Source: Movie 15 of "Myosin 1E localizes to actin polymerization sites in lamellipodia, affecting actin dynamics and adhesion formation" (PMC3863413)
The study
The authors film fluorescently tagged proteins in spreading cultured cells to ask where Myosin 1 motors go in lamellipodia (thin sheets at the cell edge). They test Myosin 1 function with deletion mutants, siRNA knockdown and a drug.

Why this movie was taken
It is the drug test. REF52 fibroblasts stably express fluorescent paxillin (green; called GFP in the caption, YFP in the methods), a protein of cell–matrix adhesions. Left, labelled DMSO: control (the caption says untreated; DMSO is the drug solvent). Right, labelled PCIP: cells given pentachloropseudilin, an inhibitor of all Myosin 1 isoforms (10 µM final, printed as "10 µm"). Each panel shows a lamellipodial region. The time of drug addition relative to the first frame and the microscope are not stated. The printed clock runs from 0 to 500 sec over 126 frames, about 4 s apart; the caption says every 4 min, which does not match the clock. Scale bar 2 µm.

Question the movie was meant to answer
Do paxillin-marked adhesions and the lamellipodium differ, in shape or behaviour over time, between control and PCIP-treated cells?

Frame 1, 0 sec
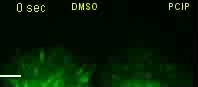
Fibroblasts spread by pushing out a lamellipodium, a thin sheet in which branched actin polymerises against the front membrane while the network flows back toward the cell body. Integrins clutch that flow to the matrix, and paxillin joins them early as a scaffold, so tagged paxillin marks both nascent adhesions and the longer ones that mature under tension. In other work, adhesions typically form beneath the lamellipodium, then either turn over within about a minute or elongate along actin bundles. Myosin 1 motors are single-headed and link actin to membrane through their tails; they could carry or hold components at the protruding edge. PCIP inhibits the whole class, so this comparison asks whether adhesions and protrusion depend on that activity.

At the start, the control cell already has adhesions engaged close to its front: a short paxillin streak points roughly toward the edge, with denser, brighter patches behind. The PCIP-treated cell shows only faint, poorly defined paxillin in its outer zone and a stronger signal deeper in. That could mean fewer or smaller peripheral adhesions, but lower expression or a different focal plane would look similar, and heavy compression hides small adhesions. One frame cannot show protrusion or turnover, and drug exposure time is unknown.

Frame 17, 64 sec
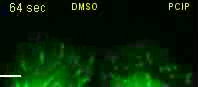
The control cell is protruding while adhesions hold it to the matrix. Its front advances by roughly 0.6–1 µm, yet the first paxillin streak stays put, as expected if integrins are clutched to the substrate while the sheet extends past them. By about 32 s a second streak appears near the advancing margin and persists, so paxillin is probably being recruited to a new adhesion under fresh lamellipodium. On one flank, a bright patch strengthens until about 44 s and then dims as smaller spots appear farther out, suggesting local disassembly behind new contacts.

The PCIP-treated cell also gains discrete paxillin: dots and one short streak sharpen from about 20 to 32 s onward, and the deeper signal brightens. This weakens the idea that it lacks peripheral adhesions; Myosin 1 inhibition, if effective by now, does not abolish paxillin clustering. These adhesions look smaller and dimmer than the control's, but compression sharpening after the first frames could mimic some of this assembly. For the same reason its advance is hard to size: the centre of its margin gains at most about 0.5 µm, mostly in the blurred first 30 s.

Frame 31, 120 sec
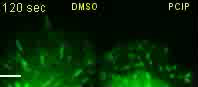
The control cell keeps extending its sheet past anchored adhesions, and several of these are strengthening. The streak that formed near the margin is now recruiting paxillin: it brightens most clearly between about 84 and 96 s and stays in place as the front passes it. The flank adhesion also gains paxillin quickly between about 72 and 84 s. Farther out on that flank, a spot present by about 92 s becomes a streak by 120 s, consistent with a new contact lengthening under load. The older central streak keeps its paxillin. The front gains roughly another 0.9 µm, on one flank by about 92 s and on the other from about 96 s. From about 96 s a faint narrow signal lies well ahead of it: an early adhesion or a thin protrusion, unresolved here.

The PCIP-treated cell advances little, by about 0.2 µm at its front. Its side dots hold position, so these contacts are anchored, but they stay short instead of elongating radially. Many small paxillin spots appear near its margin at 120 s; the abrupt sharpening suggests an image refresh revealed some already there. Less elongation would fit weaker coupling to protrusion-driven actin bundles, but one cell cannot establish a Myosin 1 effect.

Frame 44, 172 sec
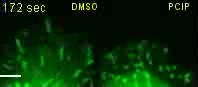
The control cell is now consolidating contacts under its recently extended sheet rather than making another clear advance. The narrow signal ahead of the margin sharpens into a short, stationary streak by about 156 s. That favours a substrate-anchored adhesion, perhaps under a very thin sheet or filopodium too dim to see. In other REF52 cells, integrin adhesions do form along filopodia ahead of the lamellipodium, which then overruns them (PMC4167701). Ahead of the outer flank streak, diffuse paxillin gathers into a faint spot by 172 s, possibly another starting contact. On the opposite flank, diffuse paxillin resolves into a radial streak between about 164 and 172 s, consistent with a contact lengthening along an actin bundle, although its sudden appearance may partly be compression. The older bright flank adhesion dims slightly by 172 s while the streak farther out persists, so paxillin may be starting to leave the rear contact. The central streak is unchanged.

The PCIP-treated cell's margin barely moves, and most of its peripheral dots keep their positions and short shapes for the whole 52 s. These contacts are therefore anchored and fairly stable; what differs from the control so far is elongation and outward spread, not paxillin retention.

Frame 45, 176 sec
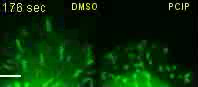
The control cell's adhesions stay engaged over these 4 s: the flank streak, the central streak and the contact farthest forward all keep their positions and nearly the same length, so none visibly assembles, slides or disassembles. That fits paxillin scaffolds turning over on a scale of tens of seconds or longer.

The faint, diffuse paxillin between the older margin and the forward contact looks stronger, but this is not evidence of new sheet. The whole control panel brightens by a similar amount in this one step, including empty areas far beyond the cell, so exposure or display is the likelier cause. Whether the forward contact lies under a thin lamellipodium or along an isolated filopodium therefore stays open.

The PCIP-treated cell's short peripheral adhesions look unchanged. Its panel is nearly a repeat of the previous image, probably because compression barely refreshed it, so this adds little about adhesion stability or Myosin 1 inhibition.

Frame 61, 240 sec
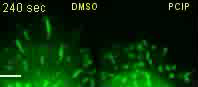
The control cell is maturing contacts under its extended sheet while dismantling others. The forwardmost adhesion brightens and lengthens step by step, from roughly 1.5 to 2 µm. Its growth is mainly toward the cell body, as expected if actin bundles and tension template paxillin addition at the inner end, though the panel limit could hide outward growth. Nearby, the faint spot ahead of the flank streak condenses further by about 208 s and becomes a short streak by 228 s, a new contact probably forming under thin lamellipodium. On the opposite flank, the radial streak I took to be lengthening loses its outer part from about 188 s and becomes a diffuse patch, suggesting disassembly. The older central and rear contacts look weaker at 240 s, but an image refresh then makes that loss uncertain.

The PCIP-treated cell's front dots become clearer from about 220 s, yet stay short and in place, with no clear margin advance. This strengthens the contrast in elongation, without establishing that Myosin 1 causes it.

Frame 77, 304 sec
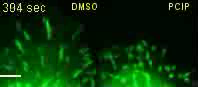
The control cell is spreading its adhesive zone outward again while keeping the contacts behind it. On the flank that had few forward contacts, paxillin appears faintly by about 272 s and forms a thin oblique streak from 284 s onward, probably a new adhesion under freshly extended sheet; diffuse paxillin around it also rises slightly. On the other side, the short contact that formed near 228 s lengthens in place, and a faint spot lies ahead of it by 304 s, too recent to call an adhesion. The forwardmost contact gains a dim outer extension from about 260 s, so its growth is not only inward. The central streak is fainter than at first but still present.

The PCIP-treated cell keeps most dots anchored and short, with no clear margin advance. However, one flank streak extends inward and nearly joins a neighbouring spot by 304 s. Elongation is therefore probably limited rather than absent, although fusion or compression could produce the same appearance.

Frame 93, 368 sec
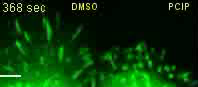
The control cell keeps adding adhesions at its front, each becoming a radial streak. The faint spot noted ahead of the newer flank contact was the start of one: paxillin there forms a dim streak by about 324 s and brightens in place through 348 s, consistent with a nascent adhesion maturing along an actin bundle. A weaker signal beside the forwardmost contact appears from about 324 s and is a thin streak by 368 s, probably another new contact. On the opposite flank, the oblique streak stays anchored and gains paxillin at its outer end. The central streak shortens from its outer end from about 348 s and is a spot by 368 s, so it is probably losing paxillin there while its inner part remains.

The PCIP-treated cell begins to give up ground. Its margin withdraws gradually by about 0.2–0.3 µm, and the outermost contact on one flank dims and shifts inward by nearly 0.2 µm, while dots farther inside move less. The edge is no longer balancing inward flow or tension, though neither is visible. The inward-extended flank streak stays joined to the spot behind it, which supports limited elongation there.

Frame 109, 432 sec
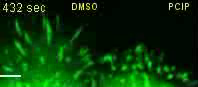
The control cell now strengthens existing contacts more than it gains new ground, with no clear margin advance. Its oblique flank streak extends toward the cell body from about 388 s, gaining a thin inner tail by 400 s while its outer end holds. The forwardmost contact also lengthens inward by about 0.3 µm. This direction fits paxillin joining along actin bundles that pull from behind, although tension itself is not visible. The weak contact beside it persists, so it is probably a genuine adhesion. The central contact stays a spot but brightens, so it has shrunk without disassembling.

The PCIP-treated cell continues to retract. Its margin withdraws by about 0.1–0.4 µm, most on the flank where the outermost contacts fade almost completely. The foremost patch and several other dots move inward by roughly 0.1–0.2 µm, so they slide or grow inward rather than staying anchored. One flank patch becomes brighter and more compact as its outer side moves in, perhaps through paxillin recruitment or crowding. Deep paxillin dims mainly at the final refresh, so its loss is unproven.

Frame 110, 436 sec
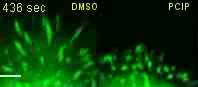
The control cell keeps its adhesions engaged over these 4 s. The forwardmost contact, the flank streaks and the central spot stay in place with nearly the same lengths, so the matrix-bound scaffold is again much steadier than the actin expected to flow over it. Diffuse paxillin appears to rise around the oblique flank streak, but the whole control panel brightens together, empty areas included, so this says nothing about the sheet thickening or extending. The long rear contact on that flank keeps its form, two brighter ends joined by a weaker strand.

The PCIP-treated cell's peripheral dots are essentially unchanged in position and shape. Its retraction is slow, so over 4 s the expected movement is far too small to see, and this step neither supports nor weakens it.

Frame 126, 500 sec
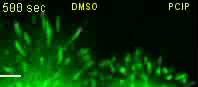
The control cell keeps reinforcing its spread contacts. Its oblique flank adhesion fills in along the thin inner tail, becoming one nearly continuous streak by 480 s, while its outer end does not advance. This extends the inward growth seen earlier and fits paxillin joining along an actin bundle. The other long contacts hold their places.

The PCIP-treated cell retracts faster than before. Its whole margin withdraws by about 0.4–0.5 µm in these 64 s, and its contacts are carried inward by about 0.2–0.4 µm, most near the edge. One flank patch dims from about 456 s into a faint smear as it moves in, so paxillin is probably leaving it, while a nearby dot brightens as it slides. The foremost patch also fades and shifts by nearly 0.4 µm, about half of it before the 480 s refresh. Contacts that keep paxillin while moving suggest that grip on the matrix is slipping under inward pull; slow inward adhesion sliding also occurs in untreated spreading cells, near 0.15 µm/min in one example (PMC2535565).

Over 500 s, then, the control builds long radial adhesions beneath an extending sheet, whereas the PCIP-treated cell forms mainly short ones, barely protrudes and then retracts. That is compatible with Myosin 1 supporting protrusion and adhesion stability, but one cell each cannot establish it.

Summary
Branched actin polymerisation pushes a lamellipodium forward while integrins clutch the flowing network to the matrix; paxillin marks those clutches. The control cell spread its adhesive zone by roughly 3 µm: about half or more of this came in the first 120 s, the rest as separate local advances until about 320 s. It left earlier contacts in place (most moved 0.3 µm or less) and built new ones beneath fresh sheet, at about 32, 92–120, 172–228, 284 and 324 s. Many became radial streaks. The forwardmost grew from about 1.5 to 2.5 µm, and the oblique flank contact filled in toward the cell body by 480 s. Some contacts lost paxillin, such as a flank streak after 188 s.

The PCIP-treated cell also clustered paxillin from 20–32 s, but mainly into short dots. Its margin gained at most about 0.5 µm along its front, held from about 120 to 300 s, then withdrew with increasing speed, by about 0.8–1.3 µm along most of its length by 500 s. Its contacts moved inward with it by about 0.3–0.6 µm, and some outermost ones faded. Actin, membrane and force were not visible.

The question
Partly. The control ends with long, radial, nearly stationary adhesions under an extended sheet, whereas the PCIP-treated cell has shorter, crowded adhesions that are carried inward along a retracting margin. Paxillin recruitment itself survives treatment. The 0 s frame is too blurred to establish whether the cells began alike, though the control already had a peripheral streak.

The movie cannot assign the difference to Myosin 1. It shows one region per condition, with unknown drug exposure, no pre-treatment period and no washout. A companion movie points the same way: one Myosin 1E siRNA cell carries rounded contacts inward as its edge withdraws by about 5 µm in 300 s, while its scrambled control moves less than 1 µm. Differences between cells or off-target effects remain possible, and compression prevents reliable lifetimes or counts.

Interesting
1. Control adhesions lengthen largely inward, shown best by the oblique contact, whose outer end holds (388–480 s). In other cells, adhesions elongate along actin bundle templates at about 0.15 µm/min (PMC3726642); the forwardmost contact's inner end advances at a similar pace, about 0.2 µm/min. Moderately sure of the direction; the panel limit hides the forwardmost one's tip. Test with paxillin plus an actin marker, before and after Myosin 2 inhibition.

2. Many PCIP-treated contacts move inward continuously after about 300 s yet keep paxillin. They may slide because their matrix grip is weak or inward pull exceeds protrusion; paxillin gained at inner ends and lost at outer ends could look similar. Shifts differ between contacts, so uniform stage drift cannot explain them all. Moderate confidence in the movement, low in its cause. Track single adhesions in uncompressed TIRF movies, with traction force microscopy and drug washout.

3. The control's forward adhesion appeared well ahead of the visible diffuse paxillin (96–172 s), and the adhesive zone later filled in around it. In REF52 cells, adhesions along filopodia form ahead of the lamellipodium, grow rearward and are overrun by it (PMC4167701), so this contact may have guided spreading in that way. Low confidence, because dim sheet could be hidden. Test with a membrane marker alongside paxillin.

